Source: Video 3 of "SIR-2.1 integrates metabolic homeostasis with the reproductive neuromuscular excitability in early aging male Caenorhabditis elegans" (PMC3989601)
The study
The authors ask how SIR-2.1, a NAD+-dependent histone deacetylase that regulates metabolism, bears on male mating behaviour during early adulthood. They compare sir-2.1(0) null males with wild-type (him-5) males, using mating tests, drugs, calcium imaging and gene expression.

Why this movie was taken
It shows a 2-day-old adult sir-2.1(0) male with a hermaphrodite, around the sperm-transfer step of copulation. Video 1 is the wild-type counterpart. In the mating observations, partners were paralysed unc-64(e240) hermaphrodites; the caption does not name the partner here. In males, sperm are stored in the seminal vesicle and leave by the vas deferens and cloacal opening; the spicules are inserted into the vulva. The image is one greyscale panel that looks like transmitted light, with no fluorescent marker stated, no labels, no clock and no scale bar. There are 45 frames of 512 by 480 pixels; the frame interval is not given.

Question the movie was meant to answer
What happens to the sperm inside the mutant male during copulation, and do they move?

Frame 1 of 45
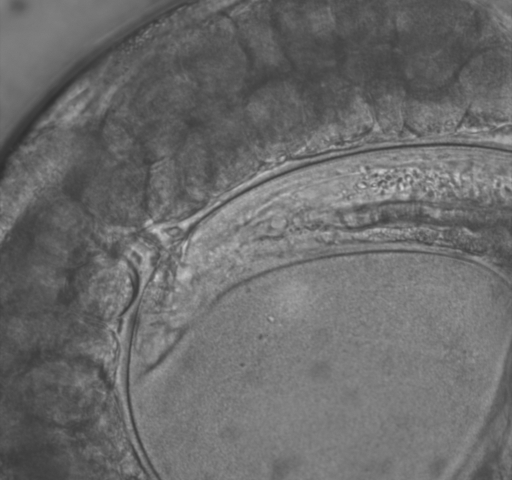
A male's tail is pressed against the vulva of a much wider hermaphrodite, at the step where sperm would be passed across. The hermaphrodite is the thick, dark body on the outside of the curve, packed with large rounded contents, probably embryos and intestine. The slender male lies along her inner side, his tail tapering just past the cleft where the two cuticles meet, which is probably the vulva.

Inside the male, a cluster of small, refractile round cells well forward of the tail is most likely sperm in the seminal vesicle. The paler tissue between it and the tail should contain the vas deferens, leading to the cloaca. The darker band beside the cluster is probably intestine.

From other work, sex muscles drive the spicules through the vulva, and sensory neurons in the spicules help hold back ejaculation until insertion. A valve then opens, and sperm flow down the vas deferens into the uterus. The movie tests whether this sequence runs in a male lacking SIR-2.1, whose altered metabolism could affect the excitability of the mating circuit.

At this moment the sperm are still stored, with no visible stream toward the cloaca. The spicules are not resolved clearly enough to confirm insertion, and one frame cannot show whether the sperm are moving.

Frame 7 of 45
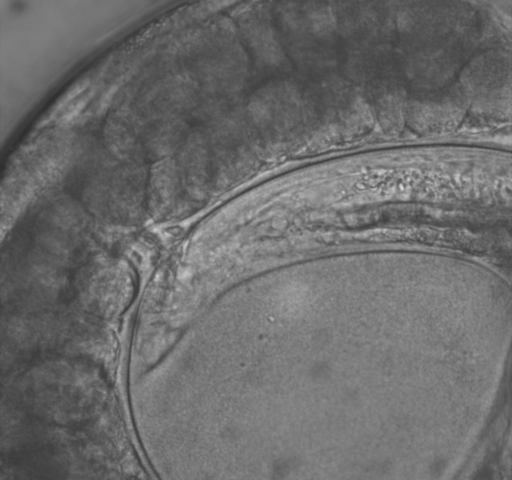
The male is still holding his sperm back, but the store already rocks to and fro inside the seminal vesicle. The sperm slip slightly headward by frame 3, swing toward the cloaca by frame 6 and ease back by frame 7. The whole swing is about half the width of the large leading cell. The leading cell, the loose cells just ahead and the packed sperm behind move the same way, so the store shifts as a group and the cells do not wander individually. No sperm enter the paler tissue beyond, which fits a valve between the vesicle and vas deferens that is still closed.

The rocking is probably passive. In other work, stored male sperm are quiescent and activate only during ejaculation (PMC3219610), so contractions of the gonad wall or of nearby muscle could be moving them. The presumed intestine beside the store shifts much less, so the whole body is not simply drifting.

The tail keeps its contact at the presumed vulva, so the male maintains his mating posture without visible release. With no known frame interval, this cannot yet be called a delay or a failure to ejaculate.

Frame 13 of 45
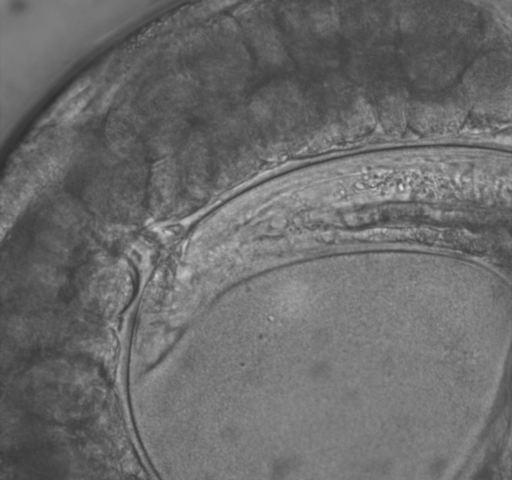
The male is still holding his sperm in the seminal vesicle, and the rocking has nearly stopped. The leading cell and its neighbours keep their arrangement and stay within a small fraction of a cell width, ending very slightly nearer the cloaca. No file of sperm forms in the paler tissue leading to the cloaca. This suggests the exit is still shut, or that the gonad is not generating enough drive to empty the vesicle; the movie cannot separate these.

The loose cells at the tailward edge become slightly clearer and move no more than the store behind them, so they are not early escapers.

His tail stays in contact with the presumed vulva, and the two are carried together only a little, so lost contact does not explain the lack of flow. Whether the spicules are fully inserted, which probably gates release, remains unresolved.

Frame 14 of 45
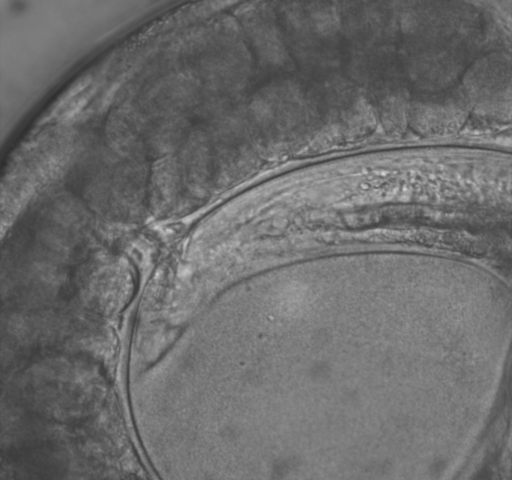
The sperm store slips headward, away from the cloaca, so the male is still not ejaculating. The leading cell and the sperm behind it shift together by about a third of the leading cell's width, and the loose cells ahead are carried the same way. No sperm enter the paler tissue leading to the tail.

The male's tail and the presumed vulva are pulled slightly headward in the same step, less than half as far as the sperm. The store therefore slides within the body, but it does so while the bodies themselves move. Because the cells shift as a group, passive movement is more likely than crawling. A contraction of the male's tail or body muscles that tugs on the tail and displaces the gonad contents would explain both movements; pressure from the gonad wall is also possible. One backward step could simply be part of the back-and-forth movement seen earlier.

The tail keeps its contact at the presumed vulva.

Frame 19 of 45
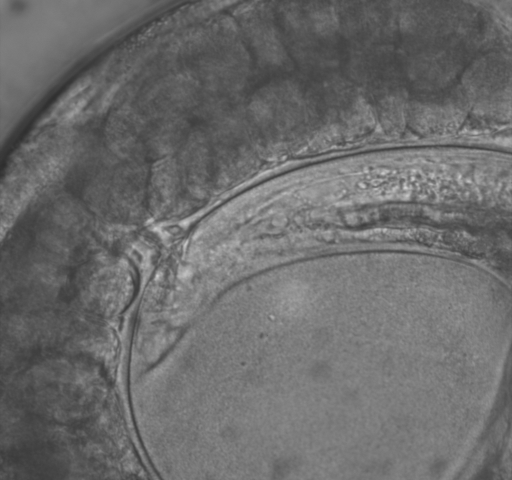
The male still retains his sperm after the largest headward slip so far. The store first continues headward through frames 15 and 16, until the leading cell lies almost a full cell width from where it was at frame 13. It then returns steadily toward the tail, recovering about two thirds of that distance by frame 19. No file of sperm enters the paler tissue leading to the cloaca, and the store does not visibly shrink.

The slip and return are one slow phase of an oscillation. Neighbouring sperm largely keep their order, which favours passive displacement over crawling. The male's tail and the presumed vulva are drawn headward to the same extreme at frames 15 and 16 and then relax, moving about a third as far as the sperm. This supports the idea that body or tail muscle is tugging the tail and displacing the gonad contents, although the movie cannot show which muscle acts.

Contact at the presumed vulva is kept. These displacements reach the sperm without producing release, probably because the exit remains closed or the push is not directed through it.

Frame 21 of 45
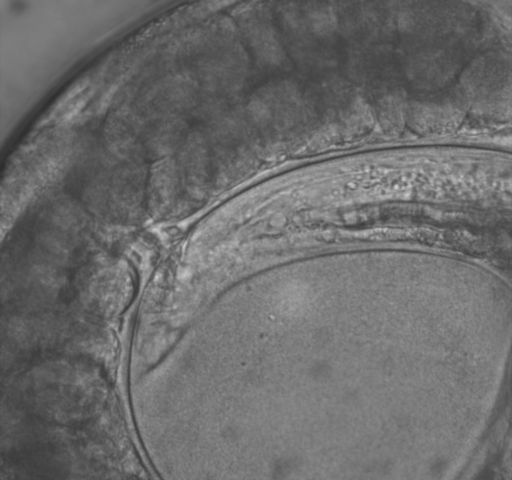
The male's sperm store now makes a clear push toward the cloaca, though this is not yet ejaculation. The leading cell edges tailward in the first step and then advances abruptly, by a little under one cell width in all, reaching its most tailward position so far. The loose cells ahead are carried about as far, so the front of the store moves as a unit.

The presumed intestine hardly moves, so the gonad contents are sliding within the male. His tail and the presumed vulva shift slightly in the tailward direction at the same time, continuing their relaxation from the headward pull of frames 15 and 16. The push therefore coincides with a movement of the body. A release of muscle tension, a pressure pulse from the gonad wall, or both could drive it; so abrupt a group advance does not fit crawling.

No file of sperm reaches the paler tissue leading to the tail, which keeps its contact at the presumed vulva. This could be the start of release or just the forward phase of the oscillation; continued advance would favour release.

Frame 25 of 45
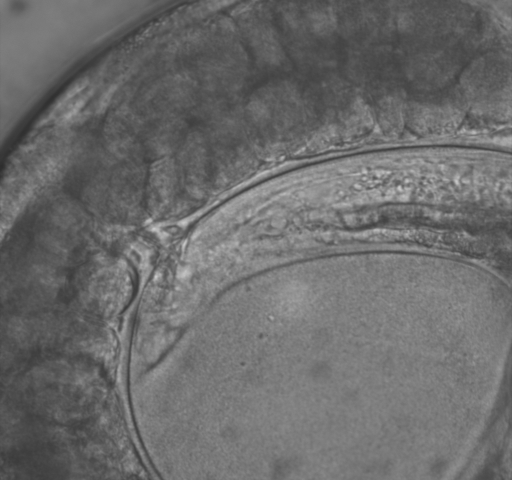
The forward push in frame 21 does not become ejaculation: the male's sperm are carried back headward and stay in the seminal vesicle. The leading cell first goes about a third of a cell width farther toward the cloaca in frame 22, pauses at 23, then retreats, slowly in frame 24 and abruptly in frame 25, when it slips back about half a cell width. The loose cells ahead go back with it, so none are left behind in the duct.

This settles the question left at frame 21 in favour of the forward phase of an oscillation. The male's tail and the presumed vulva again move headward slightly as the sperm retreat, just as at frames 14 and 15, while the presumed intestine hardly slides along the body. That repeated pairing favours displacement by body or tail muscle over crawling, and makes a pulse confined to the gonad less necessary. The return suggests the exit did not open, though a weak drive would look the same.

No sperm enter the paler tissue toward the tail, which remains at the presumed vulva.

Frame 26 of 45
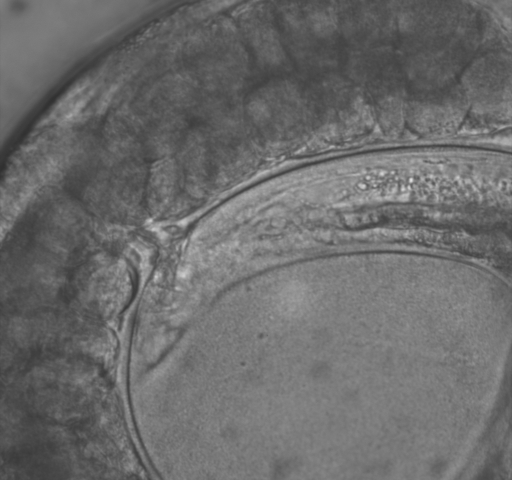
The male still holds his sperm in the seminal vesicle, and the recoil of frame 25 continues: the leading cell slips another third or so of a cell width headward, back to about where it lay at frames 1 and 19. The sperm now stand out as sharp, round, separate cells, closely packed in a band with a fairly blunt tailward end. No sperm extend into the paler tissue toward the cloaca, where the outlines of the presumed vas deferens region have become fainter.

That change in sharpness is a shift in focal plane, because specks on the agar outside the animals blur in the same steps. The sharper sperm therefore should not be read as activation, nor the fainter outlines as opening or contraction of the duct.

The round shape, with no visible pseudopods, fits unactivated spermatids, though the resolution cannot prove it. The tail remains at the presumed vulva, so retention continues without obvious loss of contact.

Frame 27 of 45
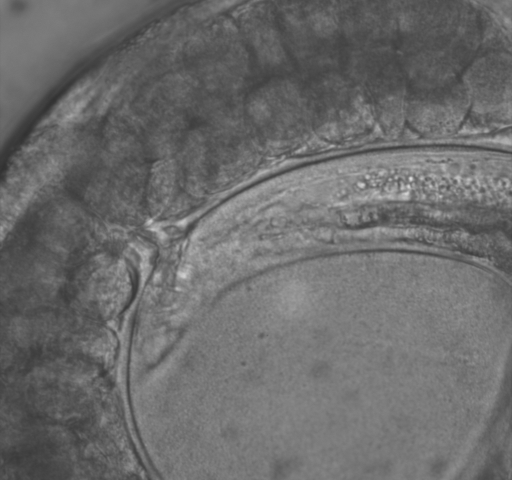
The male is still retaining his sperm, and the store is essentially at rest between pushes. The leading large refractile cell and those behind it keep their order and nearly their position along the body, easing tailward by less than a tenth of a cell width, so the recoil has neither continued nor clearly reversed.

The sperm, the presumed intestine and the male's free body wall shift sideways together by a fraction of a cell width toward the hermaphrodite. This is probably slight bending or body-wall muscle tone, and by itself it drives nothing toward the cloaca. The focal plane is still changing in this step, so the crisper outlines in the hermaphrodite's contents and the blurred tissue near the male's tail carry no biological meaning.

His tail stays at the presumed vulva, with no sperm visible in the tissue leading to it.

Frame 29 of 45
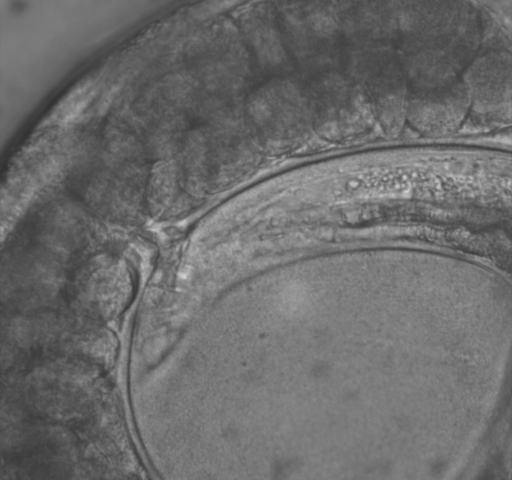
The male's sperm store is being pushed toward the cloaca again, but he has not ejaculated. The large leading cell edges tailward in the first step and moves farther in the second, by somewhat more than half a cell width in all. Sperm just behind it shift the same way, and the blurred loose cells ahead appear to be carried along too, while the tailward end of the presumed intestine stays almost fixed along the body, so the gonad contents are sliding within the male.

This forward shift follows the recoil and rest of frames 25 to 27 and is another phase of the same rocking. The tail and presumed vulva hardly move this time, so a tug on the tail explains it less well than it explains the earlier swings; pressure from the gonad wall or nearby muscle becomes the likelier cause here. The leading cell also looks larger and more sharply ringed, which is more likely a focus change than swelling or activation.

No file of sperm enters the paler tissue toward the tail, which keeps its contact at the presumed vulva. The push is no larger than the one at frame 21, which recoiled, so it cannot yet be called the start of release.

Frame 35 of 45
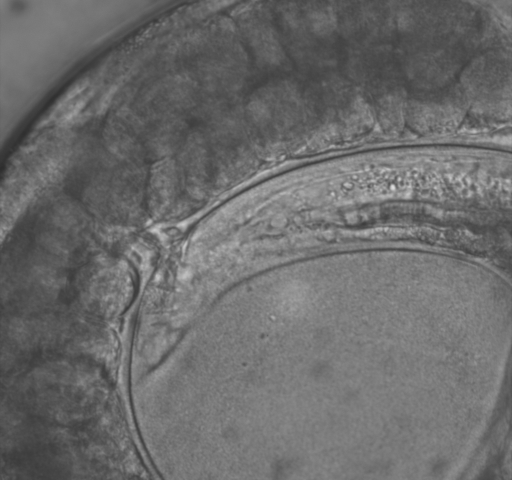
The male's sperm creep farther toward the cloaca, but they do not stream out. The leading cell advances a little by frame 30, holds to about 33 and edges on in frame 34, gaining about half a cell width in all since frame 29. By frames 34 and 35 it is back at the most tailward point it reached in frames 22 and 23, and goes no farther. Unlike the earlier pushes, this one builds slowly and is held, as if pressure in the gonad were sustained against a closed or resistant exit.

In frame 35, small refractile cells lie about one cell width ahead of the leading cell. A similar pair lay in the same place when the store was last this far forward, so they are probably the loose front of the store carried along with it and not sperm entering the vas deferens. They look crisper because the focal plane returns toward its earlier setting, which also brings back the rounded outlines nearer the tail; these form no continuous file of sperm.

The tail remains at the presumed vulva. Whether this is early release depends on further advance.

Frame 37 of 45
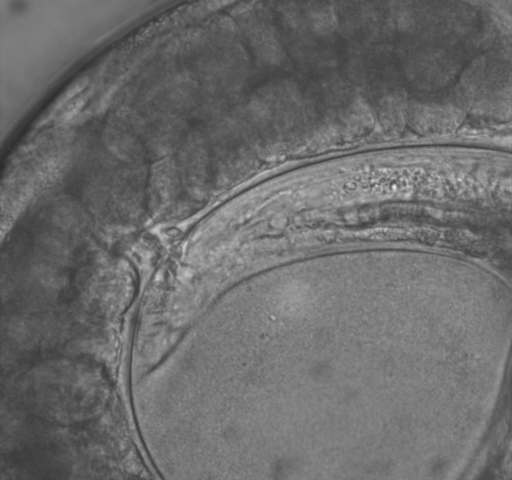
The male's sperm remain in the seminal vesicle, and the slow push that peaked at frame 35 does not grow into release. The large leading cell and the bright cells behind it keep their order and ease headward by about a fifth of a cell width. The small cells ahead ease back with them and stay visible just in front, so they belong to the loose front of the store and have not entered the duct.

The rounded outline nearer the tail stays in place, as it did in the opening frames, which favours a fixed duct or tail cell over sperm in transit. The store is therefore almost at rest near its forward position, without the clear recoil of frame 25. Either the exit is still shut or the drive is too weak to move sperm through it.

Fine structures at the tail–vulva contact become sharper, but so do specks on the agar, so focus is a sufficient explanation and spicule movement cannot be claimed. Contact itself persists.

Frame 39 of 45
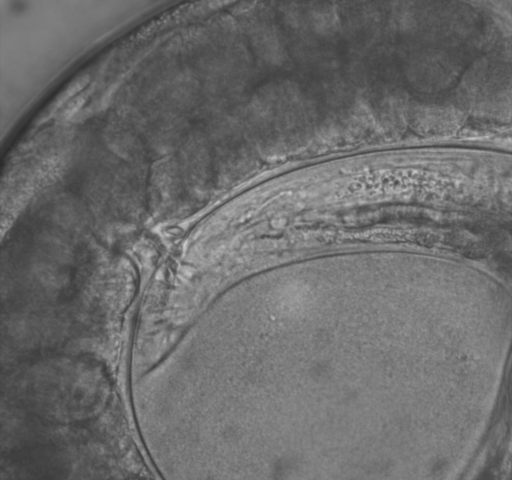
The male keeps his sperm in the seminal vesicle, and the store now recoils headward with no release. The leading cell moves back slightly in frame 38 and farther in frame 39, by about a third to a half of a cell width in all, and the loose cells ahead go with it.

The last step also brings a focus change: bright sperm turn dark-centred, the headward part of the store blurs and granules beside the presumed intestine fade. The blurring does not mean that sperm have left. The recoil itself is probably real, because the leading cell, the packed sperm and the loose cells all shift headward in both steps. The tail and presumed vulva are drawn slightly headward in the same steps, as in the earlier retreats, so the push held to frame 35 ends with the same pairing of tail tug and sperm recoil.

The rounded outline nearer the tail remains fixed. With the tail still at the presumed vulva, retention continues despite contact, though complete spicule insertion remains unproven.

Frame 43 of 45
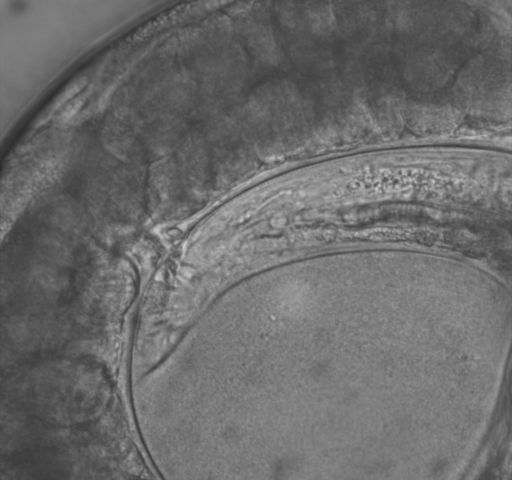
The male still holds his sperm in the seminal vesicle, and the store pauses and then starts tailward again. The large leading cell is almost still in frames 40 and 41, at the headward end of the last recoil, then eases toward the cloaca by about a fifth of a cell width by frame 43. The dark-centred cells behind it and the small loose cells ahead keep their order. The tail and presumed vulva relax slightly in the opposite sense to the last headward tug, so this looks like the start of another swing of the same small oscillation.

The cross-striations in the band beside the vesicle, probably intestine, were visible in the opening frames and return with the focal plane, so they are not evidence that its wall is folding or squeezing.

The tail stays at the presumed vulva. Bright spots and a thin line in the tissue leading to it are sharper than before but do not travel, so they are not a file of sperm. Retention continues: the swings reach the sperm but do not carry them through the exit, which fits weak or poorly directed drive, a closed exit, or both.

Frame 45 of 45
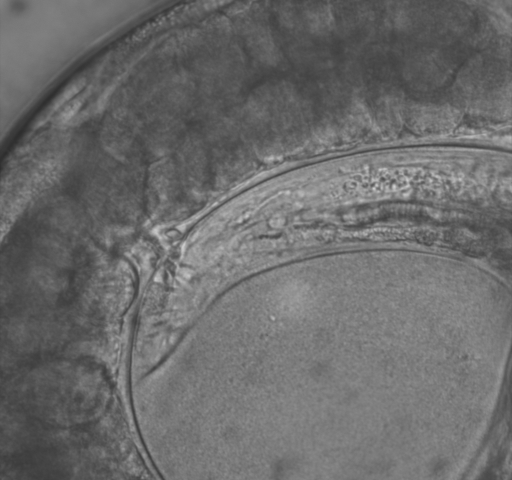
The male ends the movie with his sperm still in the seminal vesicle, although the store keeps easing toward the cloaca. The large leading cell and the loose cells just ahead of it move tailward together by about a third of a cell width, continuing the swing that began after frame 41. The tail and presumed vulva shift slightly tailward at the same time, as they did in the push at frame 21. This swing is smaller than that push, and the leading cell stops short of the most tailward point reached at frames 22 and 35.

Across the recording, the sperm shift back and forth but are never seen passing along the vas deferens, even though the tail keeps its contact. In the wild-type counterpart (Video 1), by contrast, movement spreads from the store down the male's duct to the tail, and a pale area grows inside the partner beside the vulva, which fits sperm being transferred. Contact is therefore not enough for transfer here. Weak or poorly coordinated drive, a closed exit or incomplete spicule insertion could each explain this. Without a time scale and with one male of each kind, failure to ejaculate cannot be separated from delay or attributed to loss of SIR-2.1.

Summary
A male transfers sperm by holding his tail at the vulva, inserting his spicules and opening the valve between seminal vesicle and vas deferens. From other work, the valve keeps sperm stored before insertion and opens some seconds after it, and the spicule sensory neurons then help drive release (PMC4103683). In this *sir-2.1(0)* male, the tail keeps contact with the presumed vulva from frame 1 to 45, yet the sperm stay stored. No frame interval is known, so times are frame numbers only. The store rocks as a group: a small swing at frames 3–7, headward to an extreme at 15–16, tailward to 22–23, headward again to 26, slowly tailward to 34–35, headward to 40–41, and tailward to 45. The full range is a little under two widths of the large leading cell, and the sperm end about one width nearer the cloaca than at frames 1, 19 or 26. In most swings the tail and vulva move the same way by a much smaller amount, so muscle tugging on the tail probably displaces the gonad contents; the slow push of frames 28–35 has little tail movement and may come from the gonad. Neighbours keep their order, which argues against crawling. The seminal vesicle is never seen to empty.

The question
The movie answers partly. The sperm do move, but only by up to about two cell widths, back and forth within the store; frames 14–16, 21–25, 29–35 and 39 show this best. Frame-to-frame movement stays strongest in the store, with no travelling file of sperm between it and the cloaca, so I see no transfer. The small cells ahead of the store at frame 35 are probably its loose front, in the same place as at frames 22–23. In wild-type Video 1, movement spreads down the duct to the tail and a pale area grows in the partner beside the vulva. The movie does not show why the mutant's sperm stay: spicule insertion and the exit valve are unresolved. Nor can it separate delay from failure, or blame loss of SIR-2.1, without a time scale and more males.

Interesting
1. The sperm store advances and recoils without emptying, mostly in step with small movements of the tail and vulva (frames 13–25 and 35–45). Other work reports over-excitable, poorly coordinated sex muscles in *sir-2.1* males (PMC7115159), so strong but badly timed contractions could rock the sperm without opening the exit. Confidence is moderate to high for the coupling and low for the cause. Timed imaging of calcium in gonad and sex muscles, alongside sperm tracking in both genotypes, would test it.

2. The stored sperm look round, without visible pseudopods (frame 26), which fits unactivated spermatids moved passively. Confidence is moderate, limited by resolution. Higher-magnification imaging of dissected sperm, with and without an activator such as Pronase, would show whether they are inactive but competent.

3. The tailward push of frames 28–35 is slow, is held, and comes with little movement of the tail. It could be pressure from the gonad itself against a shut valve. Confidence is low, because the focal plane is shifted for part of it. Labelling the gonad wall and valve, and imaging them through depth together with the sperm, would show whether the gonad contracts while the exit stays closed.

